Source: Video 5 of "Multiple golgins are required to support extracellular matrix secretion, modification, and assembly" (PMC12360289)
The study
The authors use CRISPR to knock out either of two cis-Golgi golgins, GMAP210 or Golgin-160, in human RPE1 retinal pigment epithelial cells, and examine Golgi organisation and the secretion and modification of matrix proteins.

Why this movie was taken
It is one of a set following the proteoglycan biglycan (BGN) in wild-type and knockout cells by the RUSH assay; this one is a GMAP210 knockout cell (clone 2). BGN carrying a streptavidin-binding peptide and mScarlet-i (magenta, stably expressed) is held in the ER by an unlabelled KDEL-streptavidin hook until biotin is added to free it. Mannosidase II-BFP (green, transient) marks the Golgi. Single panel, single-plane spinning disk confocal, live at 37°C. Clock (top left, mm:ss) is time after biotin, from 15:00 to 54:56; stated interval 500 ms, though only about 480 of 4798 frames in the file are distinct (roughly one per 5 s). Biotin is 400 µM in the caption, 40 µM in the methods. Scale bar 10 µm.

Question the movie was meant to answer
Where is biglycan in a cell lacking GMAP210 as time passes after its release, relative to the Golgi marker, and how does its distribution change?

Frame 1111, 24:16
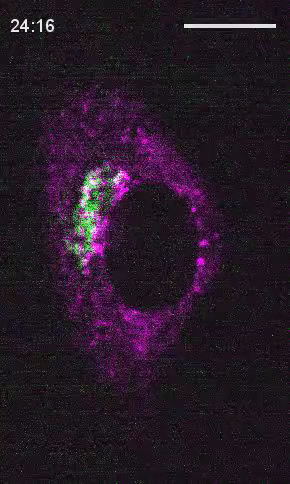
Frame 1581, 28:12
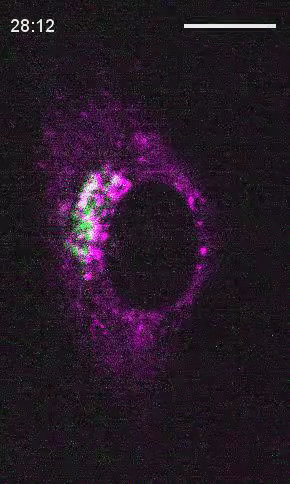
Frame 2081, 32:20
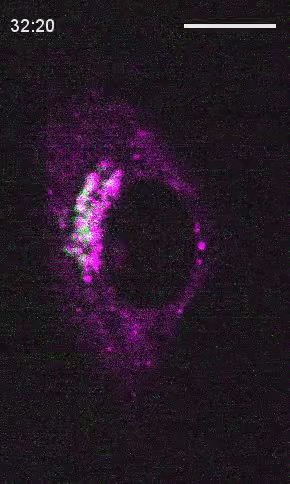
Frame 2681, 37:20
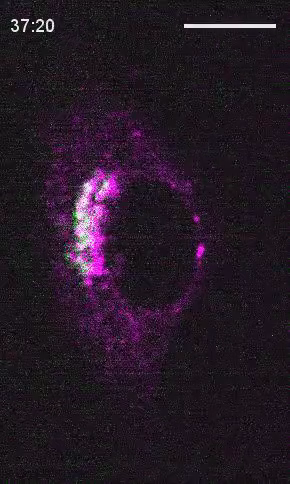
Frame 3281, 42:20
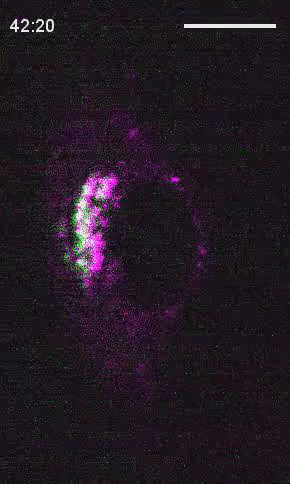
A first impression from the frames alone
Biglycan stays biased toward the side where it entered, and the bias never inverts across the mannosidase II layer. Seen: biglycan gathers first in patches with little mannosidase II on the nuclear side (by 24:16). It overlaps most of the ribbon by 32-37 min. From about 51 min the outer border again shows mannosidase II with little biglycan, while the nuclear-side lobes remain biglycan-rich. Known: mannosidase II is mainly medial, so a wave crossing an ordered stack would be expected to end on the side opposite its entry. Inference: if the nuclear side is the cis side here, much of the cargo may linger in early membranes without GMAP210, or return to them, instead of advancing as one front. Alternatives are a stack seen obliquely, trans membranes that also face the nucleus, or a channel offset. The notes give a smaller offset in the wild-type cell, which makes fixed misalignment less likely.

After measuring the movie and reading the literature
Biglycan sits nearer the nucleus than mannosidase II
In one of one cells filmed without the golgin GMAP210, biglycan in the Golgi stays shifted toward the nucleus relative to a Golgi enzyme, though roughly 30-40% of the shift may be colour misalignment, and nuclear-side and outer cargo fade by similar amounts in the last minutes, which gives no sign of selective retention there.

Three things this claim needs cannot be tested here: channel registration, the cis or trans identity of the nuclear side, and repetition. There is one GMAP210-knockout biglycan cell, and it is the cell described.

In that cell (1 of 1) biglycan reaches the Golgi at about 20-24 min. Mannosidase-poor patches appear on the nuclear side, while overlap spots appear on the upper outer ribbon too. From 22 min to the end, the biglycan centroid lies about 6 px (0.65 µm) nearer the nucleus and never changes sign. The observation's core is there.

Its size is less certain. Fine detail in the two channels fits best with a nearly constant 0.3 µm shift from 24 min on, in most but not all subregions. The live methods name no registration, but the vector differs among the three biglycan movies, so a colour offset is suspected, not proved. Removing it leaves 0.35-0.5 µm by rows or 0.5-0.67 µm by a two-dimensional centroid. Only about twice that shift abolishes the bias. The outer green rim, in contrast, is mostly shift and clipping.

The retention reading gains no support. Nuclear-side and outer bands fade by similar amounts in the last minutes: the difference is -0.005 (95% interval -0.08 to +0.07), whereas holding back 85% of the nuclear-side plateau would give +0.16. Bands also fill within about 2.4 min of each other. Against this, the farthest nuclear band fades among the slowest, the two-dimensional bias rises late, the uncorrected inner/outer ratio rises, and clipped display data limit every drain ratio. Weak retention or recycling is not excluded.

The remaining bias is best read as mannosidase-poor lobes beside the nucleus. They extend 1-2 µm from the ribbon centre, more than the 200-400 nm of one stack, and knockout tomograms show fragmented, dilated and tubulovesicular Golgi. That identity is inferred. Expecting a wave to end on the opposite visible side assumes a resolved, uniformly oriented stack.

The source already reports adjacent-then-overlapping biglycan, and Fig. S5B carries an undiscussed one-sided shoulder. A referee noticed adjacency most in GMAP210 knockout. Transit time was not significantly changed. The other two biglycan cells show weaker bias, although Golgin-160 knockout reaches 5 px early after its own correction, so specificity to GMAP210 is unproved.

What is left as new is a persistent one-sided offset measured in one cell: a further case of known cargo-enzyme separation, with cause untested.

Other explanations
R1, first reader: cargo lingers in or returns to early membranes without GMAP210. FOR: sign never inverts; early nuclear-side patches; the farthest nuclear band fades among the slowest and the 2D bias rises late; GMAP-210 depletion slows ER-to-Golgi traffic in HeLa. AGAINST: no nuclear-outer drain difference with a control that would detect strong retention; Golgi transit time not significantly changed. Nuclear side = cis was never tested. About 10%; small retention or recycling is not excluded.

R2: entirely misregistration. FOR: near-rigid vector. AGAINST: twice the best-fit shift is needed to abolish the bias; mannosidase-poor patches lie beyond it. About 12%.

R3: late nuclear-side lobes are TGN or trans, so cargo did progress. FOR: cargo reported to concentrate in the TGN before exit (PMC12508209). AGAINST: the same side was enriched early. Not separable. About 15%.

R4: cargo at rims, mannosidase interior. AGAINST: would flank both sides. About 5%.

R5: clipping, focus or drift alone: clipping shapes overlap and the late green rim, but not a one-sided sign. About 3%.

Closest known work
Nearest: PMC12360289 (source, opened): same cell, adjacent-then-overlapping biglycan, and an undiscussed one-sided shoulder in S5B. Left as new: only that in 1 cell the one-sided bias keeps its sign to 55 min, with its size and drain measured.
PMC12508209 (opened at passages): cargo wave across the stack; mean cargo peak did not fully reach the TGN peak at the times studied. Uses GM130/TGN46 calibration; other cargoes; no golgin loss.
PMC12237403 (abstract, introduction and start of results read): intra-Golgi velocity falls toward trans and residence time varies with cargo. Ministacks, no golgin loss.
PMC6294550 (opened at passages): enzymes interior, bulky cargo at rims, a cargo-enzyme separation without retention.
PMC4406126 (opened at passages): GMAP-210 depletion delays traffic to ERGIC and Golgi; no persistent offset in the passages read.
PMC5825869, PMC6413787, PMC6328090: search results only, not opened.

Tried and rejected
Green-channel nuclear edge for registration: compression echoes of magenta. ER-phase cross-correlation minimum: weak and inconsistent. Offsets before about 20 min: magenta is still ER. SPARC whole-box centroids: ER-contaminated until late. One microscope-wide shift vector: rejected, vectors differ among movies. My earlier label 'artefact' was withdrawn: the bias survives the best-fit shift, and only about 6 px removes it.

